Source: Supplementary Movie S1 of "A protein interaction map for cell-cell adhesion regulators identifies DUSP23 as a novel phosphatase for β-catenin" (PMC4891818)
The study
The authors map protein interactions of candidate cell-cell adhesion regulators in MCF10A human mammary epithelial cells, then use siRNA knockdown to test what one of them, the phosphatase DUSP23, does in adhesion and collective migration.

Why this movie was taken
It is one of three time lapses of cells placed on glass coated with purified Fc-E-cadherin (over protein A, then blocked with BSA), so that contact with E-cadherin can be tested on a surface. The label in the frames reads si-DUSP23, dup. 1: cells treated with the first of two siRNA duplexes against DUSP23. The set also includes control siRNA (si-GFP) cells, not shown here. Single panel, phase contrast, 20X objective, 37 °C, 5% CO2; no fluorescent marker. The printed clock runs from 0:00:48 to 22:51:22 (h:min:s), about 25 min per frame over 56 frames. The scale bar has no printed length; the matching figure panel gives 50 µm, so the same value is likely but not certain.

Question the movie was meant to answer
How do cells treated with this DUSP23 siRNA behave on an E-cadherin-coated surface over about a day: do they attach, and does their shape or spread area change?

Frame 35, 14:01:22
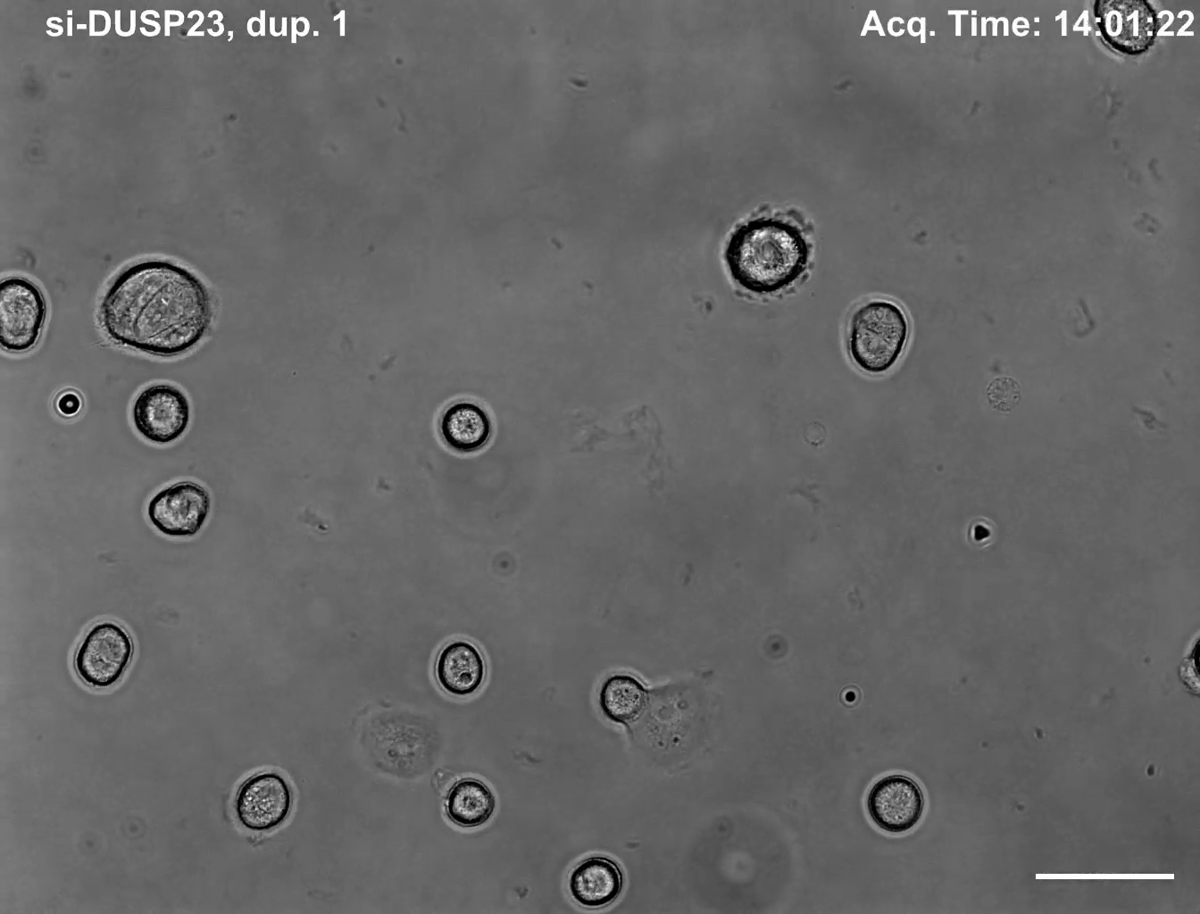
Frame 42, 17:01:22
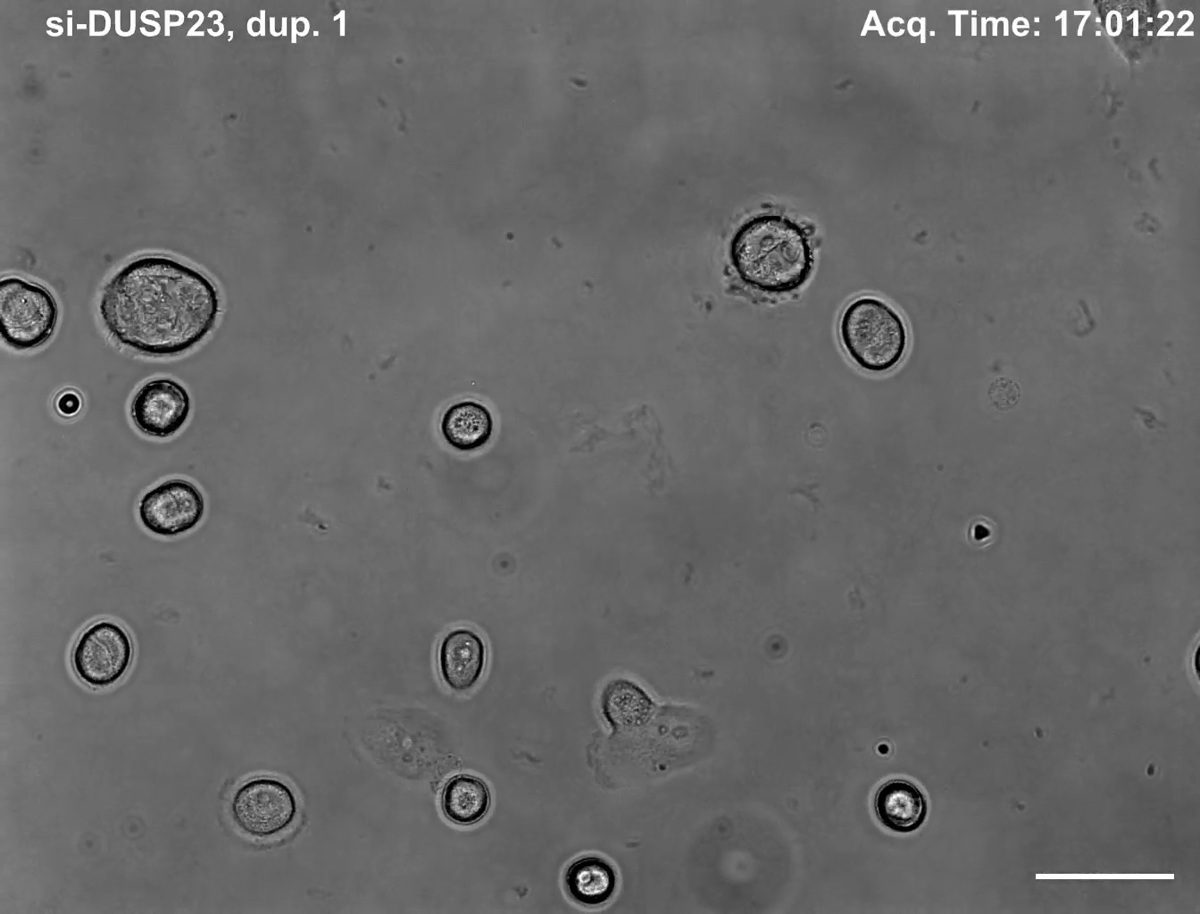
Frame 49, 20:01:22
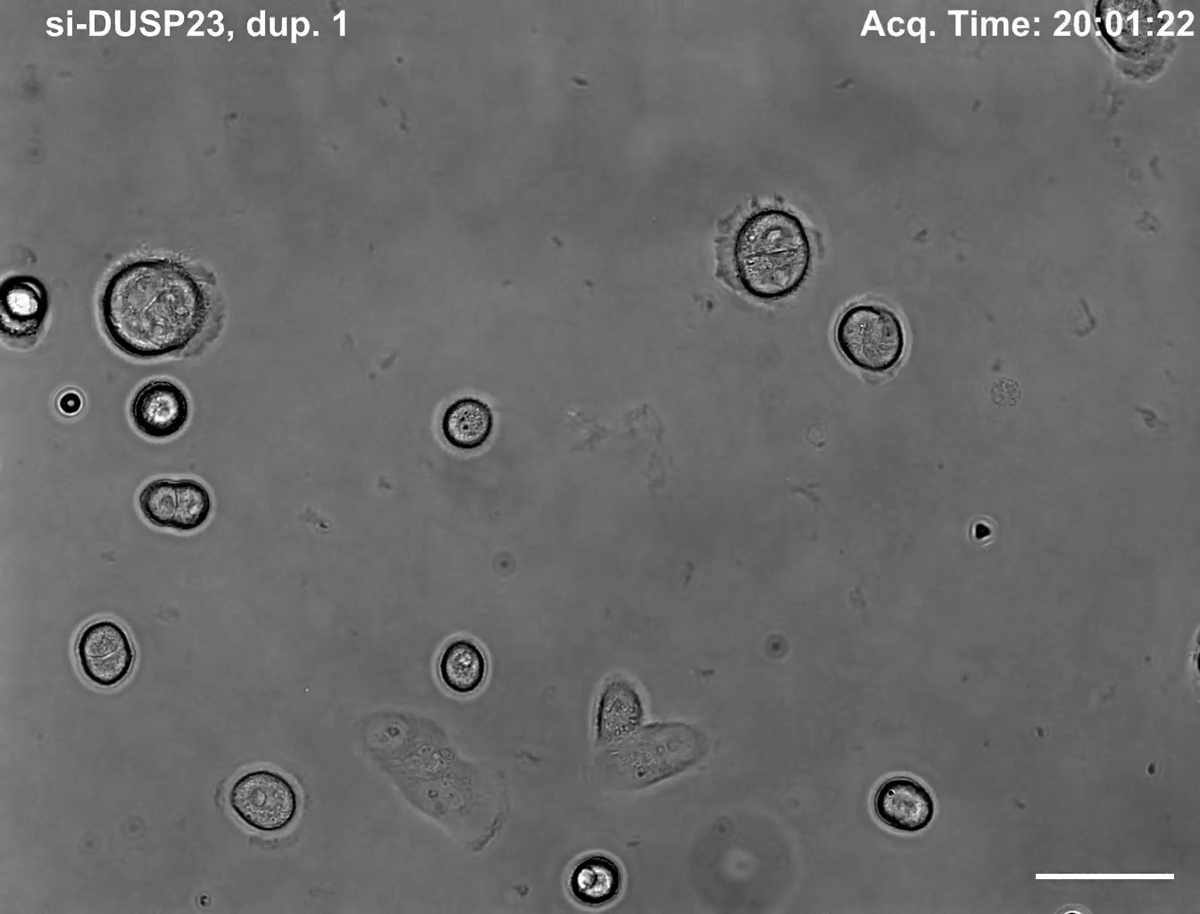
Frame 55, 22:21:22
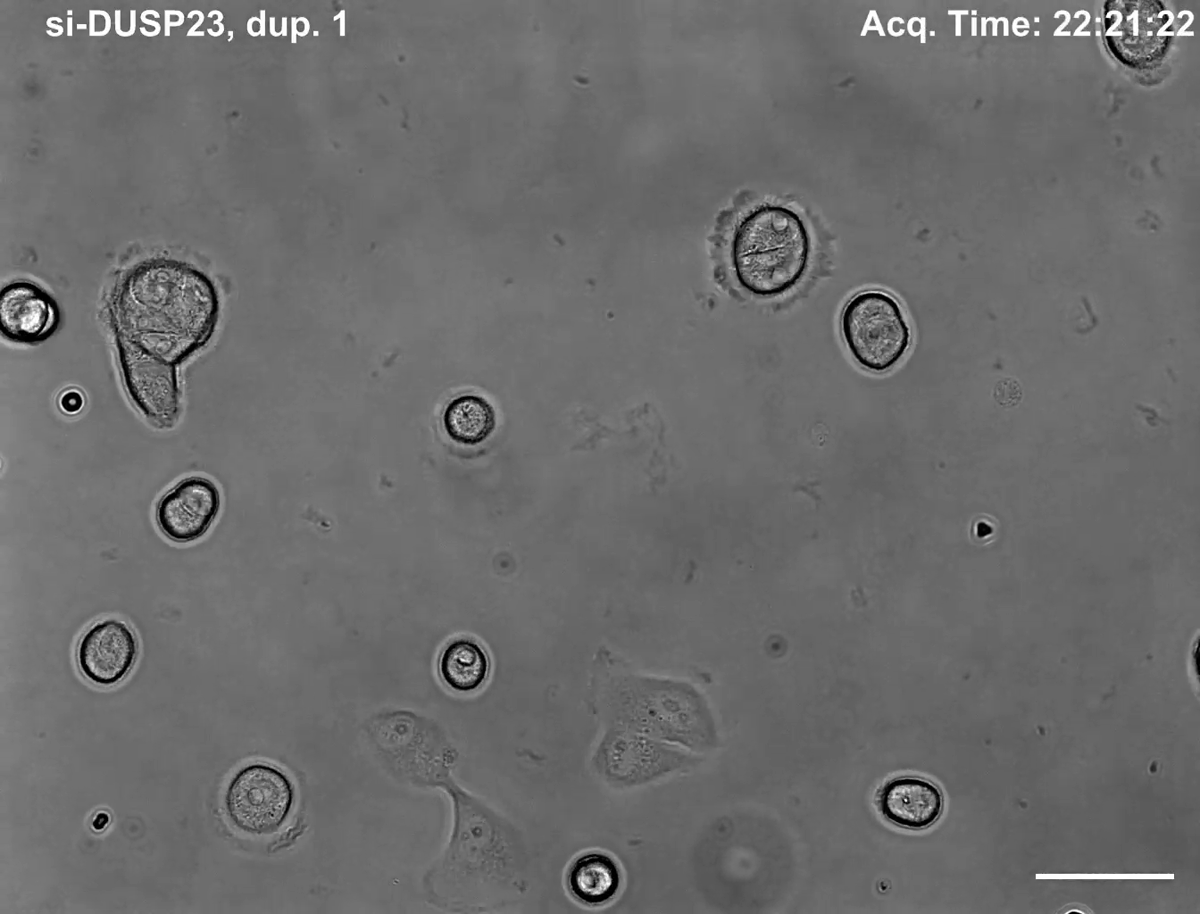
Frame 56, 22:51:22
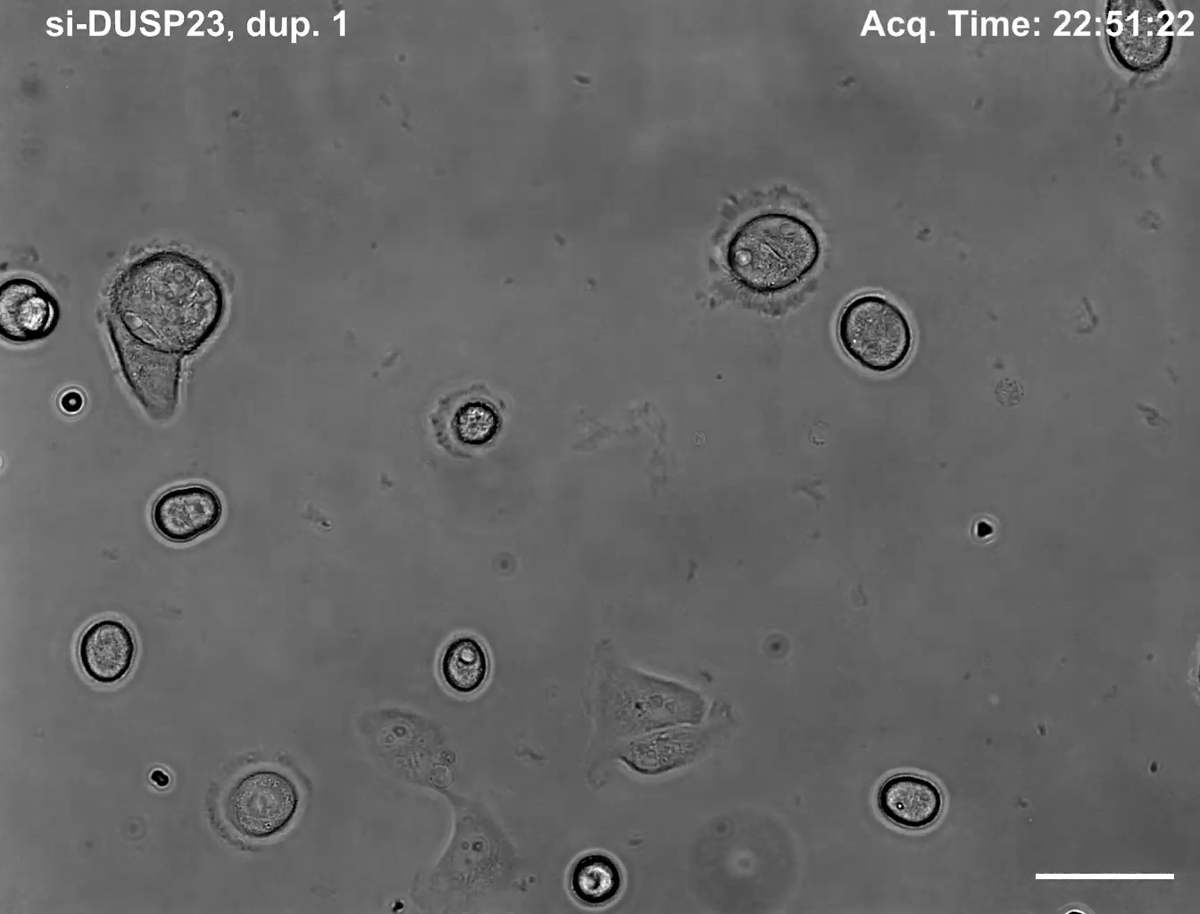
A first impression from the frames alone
A cell round for about fifteen hours flattens within one frame interval when it meets a spread cell. Seen: this cell keeps a thick rim at nearly the same place from about 1:41 to 17:01. By 17:21 it is a low sheet with a visible nucleus, joined to the earlier flat cell whose margin had come close. Inference: it had the machinery to spread all along but lacked a trigger, so its long rounding was a held state and not incapacity. Contact with a spread cell, traction through a new cadherin junction, or matrix left by the first spreader could release it. The round partner in the other flat pair takes many hours to do the same, so contact alone does not set the speed.

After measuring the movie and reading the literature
Long-round cell flattens suddenly beside a spread neighbour
One breast epithelial cell that stayed round for about 15 hours on an E-cadherin-coated surface flattened within 20 minutes, about three hours after a bleb-like bridge linked it to a spread neighbour; whether the contact caused this was not tested, and easier spreading after contact is already known.

What cannot be tested comes first: these movies contain no manipulation of contact and no frame between 17:01 and 17:21, so neither a trigger nor a mechanism can be shown.

The event itself is real (1 of 1). A cell stays a thick-rimmed sphere beside the first flat cell from about 1:41-2:21 to 17:01, and 20 min later is a thin, nucleated cell sharing a straight border with it. Its dark rim falls from 718 to 148 px in one step, against at most 111 px in any other step, with the background unchanged. The alternative that it floated off while the flat cell divided is unlikely: the flat cell had one nucleus and never rounded, and the debris attached to the round cell remains at the border.

Two details correct the first reading. A bleb-like body bridged the cells from 14:01, so the switch trails first bridging by about 3 h. And the cell moved about 13 um toward a neighbour that lost area, so it did not simply expand in place.

Counting narrows the claim. Four round cells or lone objects came to touch flat cells, two here and two in si-GFP; all four flattened eventually, but only this one within a single frame. Without such contact 2 of 15 lone objects flattened. That favours contact-assisted spreading, but the groups are small, scored by eye and chosen after the fact. Against it, the first spreader flattened alone, and the round partner of the other flat cell resisted for 6-7 h. A second abrupt change in this movie (frame 53) involved a rimmed cluster rather than a flat cell, so I no longer count it as a repeat. The dup. 2 movie offers no flat neighbour in 32 frames viewed; its round cells in mutual contact stayed round.

Speed is weak evidence, since rounded cells commonly flatten in minutes once they start. Controls also spread on joining others, so nothing here is particular to DUSP23 loss.

The paper reports only reduced attachment and spreading, and Fig. 5a pictures the other duplex; Fig. S5 concerns fibronectin and junctions. The nearest paper, PMC6369430, describes lagged, switch-like onset and states that cells in contact spread much more readily. What remains new is one dated example on Fc-E-cadherin: a new case of a known kind, with "held state" and "release" as inferences.

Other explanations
(1) Intrinsic random onset, contact coincidental (about 30%). For: lag then fast spreading is normal (PMC6369430); area rises 2-4 times in the first 10 min in single fibroblasts (PMC6310885 abstract), so a one-frame change needs no trigger; A spread alone; 3 h lag. Against: 2 of 15 without contact versus 4 of 4 with it, though post hoc and small.
(2) Matrix or track left by A (about 9%). For: T moved onto A's territory. Against: nothing decisive; not separable here.
(3) Round cell floated off while A split (about 4%). For: the two bodies at frame 43 total only about 1.5 times A's area. Against: A had one nucleus with two nucleoli and no mitotic rounding; both later nuclei are full size; T's debris stays at the interface; no extra round object at frame 43.
(4) Artefact or splice (<1%): a check.
(5) Specific effect of DUSP23 loss (about 2%): spreading on joining also occurs in si-GFP; n is one movie per condition.

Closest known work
Nearest: PMC6369430 (opened). Spreading onset in isolated fibroblasts and endothelial cells is a lagged, nucleation-like switch; the authors state that once cells come into contact, cadherin-based and other mechanisms engage and they spread much more readily and significantly. Same: lag, switch, contact assistance. Differs: fibronectin glass for the assay pictured, non-epithelial cells, contact effect stated and not measured, lag far shorter than 15 h.
PMC6310885 (opened): single fibroblasts; fast phase 5-20 min; cells with depolymerised microtubules stay round for long, then spread. Differs: no contact.
PMC2711623 (opened): cells on linear soft gels keep stiffness-dependent shapes unless very close or in molecular contact. Differs: soft gels.
PMC4891818 (source, passages opened): same cells and surface; population statement only.
Left as new: one dated single-cell example on Fc-E-cadherin in a DUSP23 knockdown. No paper showing it was found in 8 searches.

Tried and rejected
Splice, drift or focus jump: rejected. Floating off plus division: unlikely. Texture outlines merged cells and halos, so approximate hand outlines were used. Misplaced ROIs in a check were discarded for A, B and the isolated cells; B's trace in a check includes its partner and is unreliable. U and the si-GFP chains, which I first offered as repeats, are withdrawn as repeats of the exact event: U's neighbour was a rimmed cluster, and chain neighbours were round or only just flattening. The automatic track ends also include merging and tracking losses, so fates were read by eye. No p value: contacts were few, chosen after the fact, and the cells share fields.

